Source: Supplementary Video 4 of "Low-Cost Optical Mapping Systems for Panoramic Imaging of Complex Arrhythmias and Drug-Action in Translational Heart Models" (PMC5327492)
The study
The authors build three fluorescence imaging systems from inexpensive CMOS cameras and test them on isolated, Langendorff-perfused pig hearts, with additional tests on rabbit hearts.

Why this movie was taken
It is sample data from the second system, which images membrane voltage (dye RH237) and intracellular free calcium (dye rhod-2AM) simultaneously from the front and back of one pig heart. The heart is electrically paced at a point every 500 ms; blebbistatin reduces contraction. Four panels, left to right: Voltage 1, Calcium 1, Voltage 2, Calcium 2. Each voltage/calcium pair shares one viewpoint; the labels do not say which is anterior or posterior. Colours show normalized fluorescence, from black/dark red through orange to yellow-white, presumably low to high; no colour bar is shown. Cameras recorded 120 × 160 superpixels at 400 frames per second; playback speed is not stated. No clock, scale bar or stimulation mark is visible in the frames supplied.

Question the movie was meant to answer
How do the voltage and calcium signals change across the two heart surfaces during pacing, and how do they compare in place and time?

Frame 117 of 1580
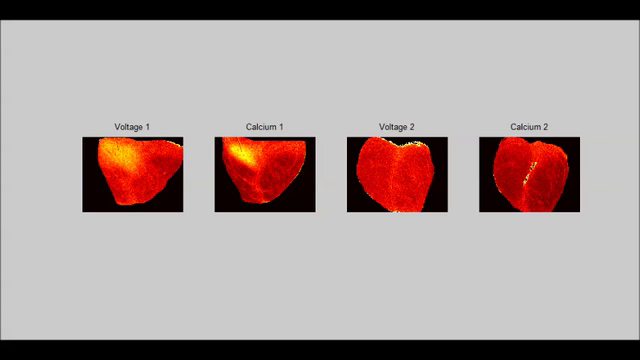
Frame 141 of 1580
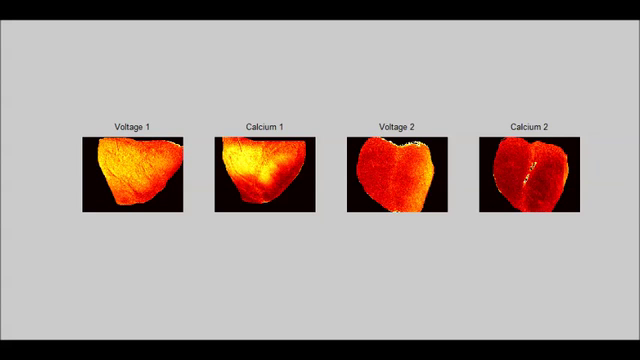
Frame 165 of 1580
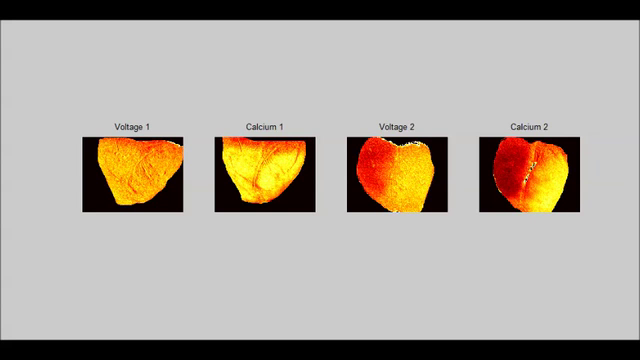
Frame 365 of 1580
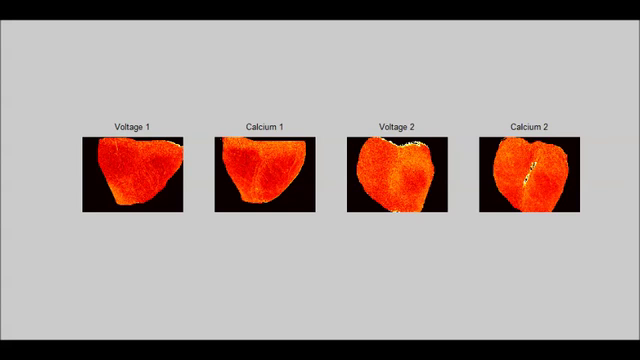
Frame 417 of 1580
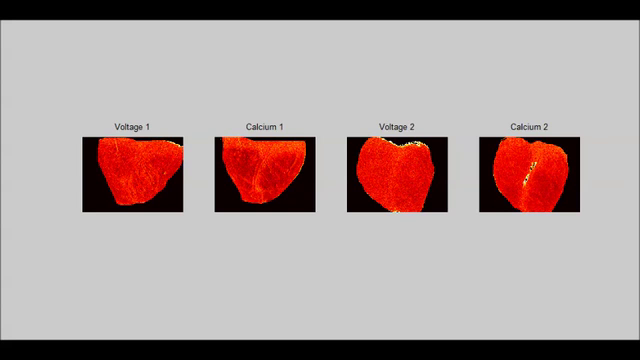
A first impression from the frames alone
Shorter action potentials on the late side nearly cancel the activation delay. Depolarization reaches the far side of the groove late (frames 165, 569, 953), yet both sides repolarize at about the same time (frames 361, 766). The earlier notes estimate about 260 ms against about 290 ms at 80% recovery, for a firing difference near 40 ms. This inverse relation would flatten recovery across the surface. Electrotonic shortening where fronts meet, a left-right ventricular difference in potassium current, or adaptation to a previous activation sequence (cardiac memory) are all possible; these frames cannot choose among them.

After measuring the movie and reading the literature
Matched left-right recovery depends on uncorrected signal drift
In one paced pig heart the late-firing right ventricle seems to catch up and recover with the left, but the size of that effect changes with how a drifting signal is corrected, and full catch-up was not seen in the four other recordings opened.

When a heart is paced at one point, distant muscle fires late. If late muscle also had shorter action potentials, the surface could recover together. The first reader proposed this for View 2. The two decisive tests, motion correction and opposite-side pacing, cannot be run on this movie.

The paper's Fig. 6 identifies the view as anterior: the early side is LV and the late side RV. The movie shows what was described. After detrending, in 3 of 3 beats RV fires about 30 ms late, has APD80 near 260 against 290 ms, and reaches 80% recovery within 2 ms of LV.

The number is not secure. RV resting signal climbs from 0.31 to 0.44 over the clip while LV changes little. Left uncorrected, cancellation appears in 0 of 3 beats, although the gap narrows from 24 to 7 ms as the drift slows. Equal recovery therefore depends on assuming linear drift within each beat. The RV plateau also sags when tissue texture, a sign of motion, is greatest, and adjusting for APD30 removes the difference. Calcium, on separate cameras, gives RV transients only 13-15 ms shorter for a 35 ms delay.

Several measurements go the other way. Detrended values repeat in both views; -dF/dt timing gives a shorter RV; fixed-slope fits with motion regressors keep about 28 ms; fine-scale texture accounts for only 12-14 ms. A modest real difference is plausible.

A graded inverse relation is not seen. The pooled anterior slope (-0.95) comes largely from a step at the groove: it is -0.53 (r -0.25) inside LV and +0.40 inside RV. Posteriorly the pooled slope is +0.11.

Near-cancellation appears in 0 of 4 other movies, none detrended. In Video 1, LV-paced with late RV, APD80 is equal (254 and 256 ms) and recovery follows activation one to one (slope 1.01). In Video 3 paced and sinus beats have the same APD map (r 0.92) and APD changes are unrelated to timing changes (r 0.06), against immediate electrotonic control in that heart; a fixed optical bias could look the same, and slopes inside its ventricles are negative. Video 5 shows partial compensation; the rabbit slope is -0.09.

The source paper gives no regional durations in the passages and figures examined. The nearest study found weak coupling in pig LV wedges, -0.26 against -1.03 in rat. Cause, including cardiac memory, is untested. I score it low: a real pattern on screen, by inference inflated by drift and motion, with a possible small ventricular difference beneath it.

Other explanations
Genuine intrinsic RV-LV difference near 30 ms (0.28). For: step at the groove, both views, 3 of 3 detrended beats, -dF/dt, fixed-slope fits. Against: drift dependence, calcium size, APD30 adjustment, and no such difference in Videos 1 and 3. Ionic cause untested.
Electrotonic or front-collision shortening (0.07). For: pooled slope -0.95; negative slopes inside each ventricle in Video 3. Against: +0.40 inside RV, View 1 pooled +0.11, Video 1 +0.01. In Video 3 (1 paced and 1 sinus beat) the APD80 map stays put (r 0.92) while AT changes (SD 11 ms); APD change vs AT change has slope 0.03, r 0.06. A fixed optical bias could also keep the map constant, and this is another heart.
Cardiac memory (0.05): untested, pacing history not given.
Colour-scale saturation (below 0.05): voltage traces lie at about 0.3-0.75 of the scale.

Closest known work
PMC3792354 (opened, passages) is nearest: AT-APD80 slopes -1.03 in rat hearts and -0.26 in pig LV wedges; RT dispersion narrows in rat, not pig; rat RV-LV insertion sites show a band of long APD. SAME: question, measure, blebbistatin, and a similar-looking groove band here (about 295-308 ms). DIFFERENT: its pig data are LV wedges, ours a whole heart with RV. Left as new: only a possible RV-LV step in one whole pig heart, not established.
PMC9043407 (opened, passages): infarcted pigs, LV ARI similar for RV and LV pacing at 500 ms; no RV-LV comparison in the passages read.
PMC6399141 (opened, passages): pig optical vs sock RT, error 17.4 ms; notes that movement may shift markers.
PMC6224482, PMC7264405, PMC10952556 (search openings only): motion artefact in optical mapping.
PMC6456660 (search opening only): interventricular APD-restitution differences, rat.

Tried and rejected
Linear and nearest-colour inversion of the hot map. APD by last crossing of 20%, by maximum -dF/dt, and by parametric fits with and without texture-derived motion regressors; the fits disagree because plateau slope trades against APD. The texture regression ran for View 2 only before the script failed; the remaining parts, except that regression in View 1, were rerun in a check. Groove lines in Videos 3 and 5 were placed by eye. A first whole-surface pass on Video 3 gave AT-APD slopes of -0.33 (paced) and -1.16 (sinus), r -0.20 and -0.34, which lean towards the first reader's view.

